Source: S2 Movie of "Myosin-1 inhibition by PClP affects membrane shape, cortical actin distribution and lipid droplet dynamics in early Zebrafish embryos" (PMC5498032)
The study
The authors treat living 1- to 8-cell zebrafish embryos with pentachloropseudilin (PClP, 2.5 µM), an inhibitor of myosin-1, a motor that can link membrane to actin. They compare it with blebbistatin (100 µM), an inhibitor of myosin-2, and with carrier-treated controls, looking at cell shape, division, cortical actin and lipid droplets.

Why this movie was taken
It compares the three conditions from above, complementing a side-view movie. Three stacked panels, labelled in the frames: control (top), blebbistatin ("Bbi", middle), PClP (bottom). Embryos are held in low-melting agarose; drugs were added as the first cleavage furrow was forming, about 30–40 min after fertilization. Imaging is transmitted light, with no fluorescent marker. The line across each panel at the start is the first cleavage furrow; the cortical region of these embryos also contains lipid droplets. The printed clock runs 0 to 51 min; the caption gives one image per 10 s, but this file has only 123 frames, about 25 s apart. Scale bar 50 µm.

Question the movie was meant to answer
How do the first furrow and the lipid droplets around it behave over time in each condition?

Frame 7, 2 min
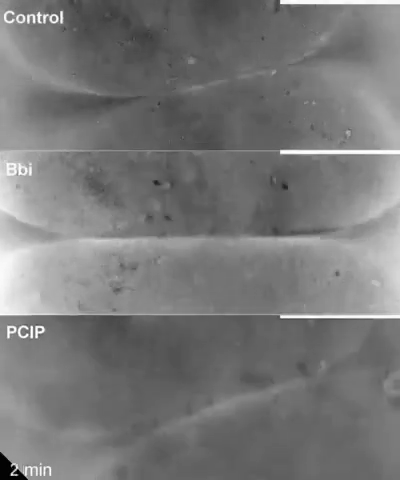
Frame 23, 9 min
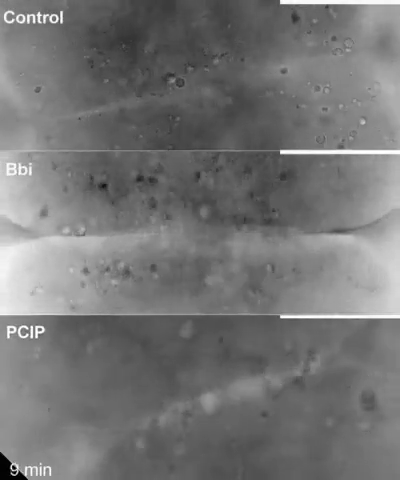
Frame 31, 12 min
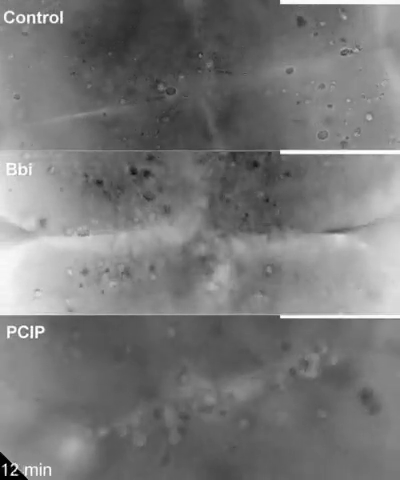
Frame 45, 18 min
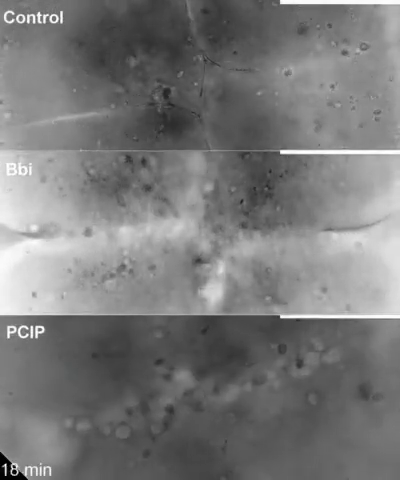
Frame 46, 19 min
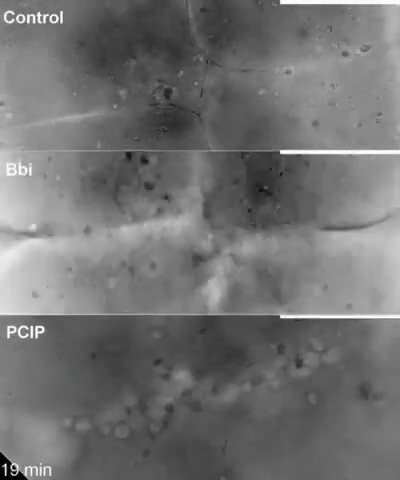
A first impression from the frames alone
Droplets and pale bodies appear on the PClP furrow before its line breaks up. A mostly smooth line at 5-7 min gains dark granules and pale rounded bodies at 8-9 min, splits into separate pale patches by 12-13 min and is a droplet chain by 16-18 min. The order is accumulation, then loss of edge. One reading is that the partition membrane fragments into vesicles when membrane-actin tethering is weak; another is that packed droplets physically disrupt or simply hide the partition. The pale core with dark droplets on both sides is not explained by a plain fading groove.

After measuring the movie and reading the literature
Lipid droplets gather where a drugged furrow flattens
In one zebrafish embryo given a myosin-1 inhibitor, the bright line of the first division furrow fades in patches while round droplets collect along it; the line tracks a flattening surface groove rather than the membrane itself, so the movie does not show the dividing membrane breaking into vesicles.

What cannot be tested comes first: no movie here carries a live membrane marker through depth, and only one PClP embryo is seen from above. Membrane continuity, and the nature of the early pale bodies, remain untested.

The first reader saw a real sequence. In that embryo a fairly continuous bright line gives way, mostly at 8-13 min, to patches and then a droplet chain. Line contrast falls from about 0.19 to 0.06, and 3 of 6 tracked segments lose most of theirs within 2-3 min while another persists past frame 33.

The order is less firm. Granules already sit on the furrow in frames 1-4, and a one-frame jump at 4/5 removes them from view; a second jump at 33/34 lies inside the window. After frame 5, granules rise a little, dip, then rise again while contrast falls.

Pale and dark are not fixed identities: two bodies turn from pale to dark in place, as refractile spheres do when their depth changes. But counting went against using this for the window. Between frames 22 and 32, 0 of 13 pale bodies reversed; later, at most 8 of 25 did. The largest early patches form by beading of the bright band, with no droplet resolved in the gap.

The line is a poor stand-in for membrane. In one PClP side view the surface notch flattens over the same minutes, and in the control too; a second PClP side view flattens only after about 15 min, which counts against a tight link. In this movie's control, the central bright line also fades early, and its partition is later visible as a thin dark line. In magnified side view, one PClP partition stays detectable to about 22-24 min with droplets near it, although scores at 9-13 min are weak.

I favour groove flattening plus droplets that gather and stay, at about 65%. Vesicle fragmentation is unsupported but not excluded; disruption by packed droplets is weakened by the droplet-free gap.

The paper already holds the core: droplets accumulated until the furrow could no longer be detected, with this top view in Fig 2B, movement towards the furrow in S6 and S7 Figs, and Nile red showing filled spheroids at a later stage. An earlier paper identified such granules as solid lipid droplets near normal furrows. Gathering is visible in 4 of 4 other live PClP movies, one weakly. Only the early beading, in one embryo, is left unexplained.

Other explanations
1. Partition membrane fragments into vesicles, about 13%. For: 13 early pale bodies do not show droplet-like reversal in the window; the line beads in a droplet-free stretch; the partition eventually vanishes in S4. Against: the authors' Nile red shows filled spheroids, not hollow vesicles, though S5 Fig C-D is at 2 hpf, later than this window; control line also fades. Not excluded.
2. Packed droplets physically disrupt the partition, about 9%. For: some dark granules are near before contrast falls. Against: a gap opens where no droplet is resolved; in S4 a large body rests by a still visible partition at about 12-18 min.
3. Droplets merely hide an intact partition, about 8% as sole cause. For: S4 partition visible among droplets to 22-24 min. Against: it is later not seen in clear cytoplasm either.
4. Cut or focus artefact alone, about 5%. For: jumps at 4/5 and 33/34. Against: most contrast loss runs through f22-32 without a jump.

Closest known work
PMC5498032 (opened; source): same view, same droplet accumulation, same order, droplet identity by Nile red, quantified approach in S6 Fig. Left over: only the beading into patches at 8-13 min, partly without a resolved droplet, in 1 embryo. PMC4650301 (opened): the nearest other paper; blastodisc granules are solid Nile red lipid droplets, not vesicles, and gather near normal furrow sites; no PClP, no line breakup in the passages read. PMC2686166 (not opened, abstract only): Aurora B mutants lack distal furrow structures; different lesion.

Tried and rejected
Contrast reversal as general proof that pale bodies are droplets: rejected after counting, 0 of 13 in the window. Automatic reversal counts of 8 and 7 of 25 treated as upper bounds because tracks merge onto neighbours. Fixed-band contrast clipped at its offset limit as the furrow drifts; repeated with a tracked ridge. First notch finder failed on labels; path tracing replaced it, and its failures at S1 f40 and S4 f65-70 are discarded. Left-flank fading confounded by a growing bright patch. Panel sharpness swamped by labels. Droplets in S5 and S6 were not retracked; overlaid tracks viewed only.

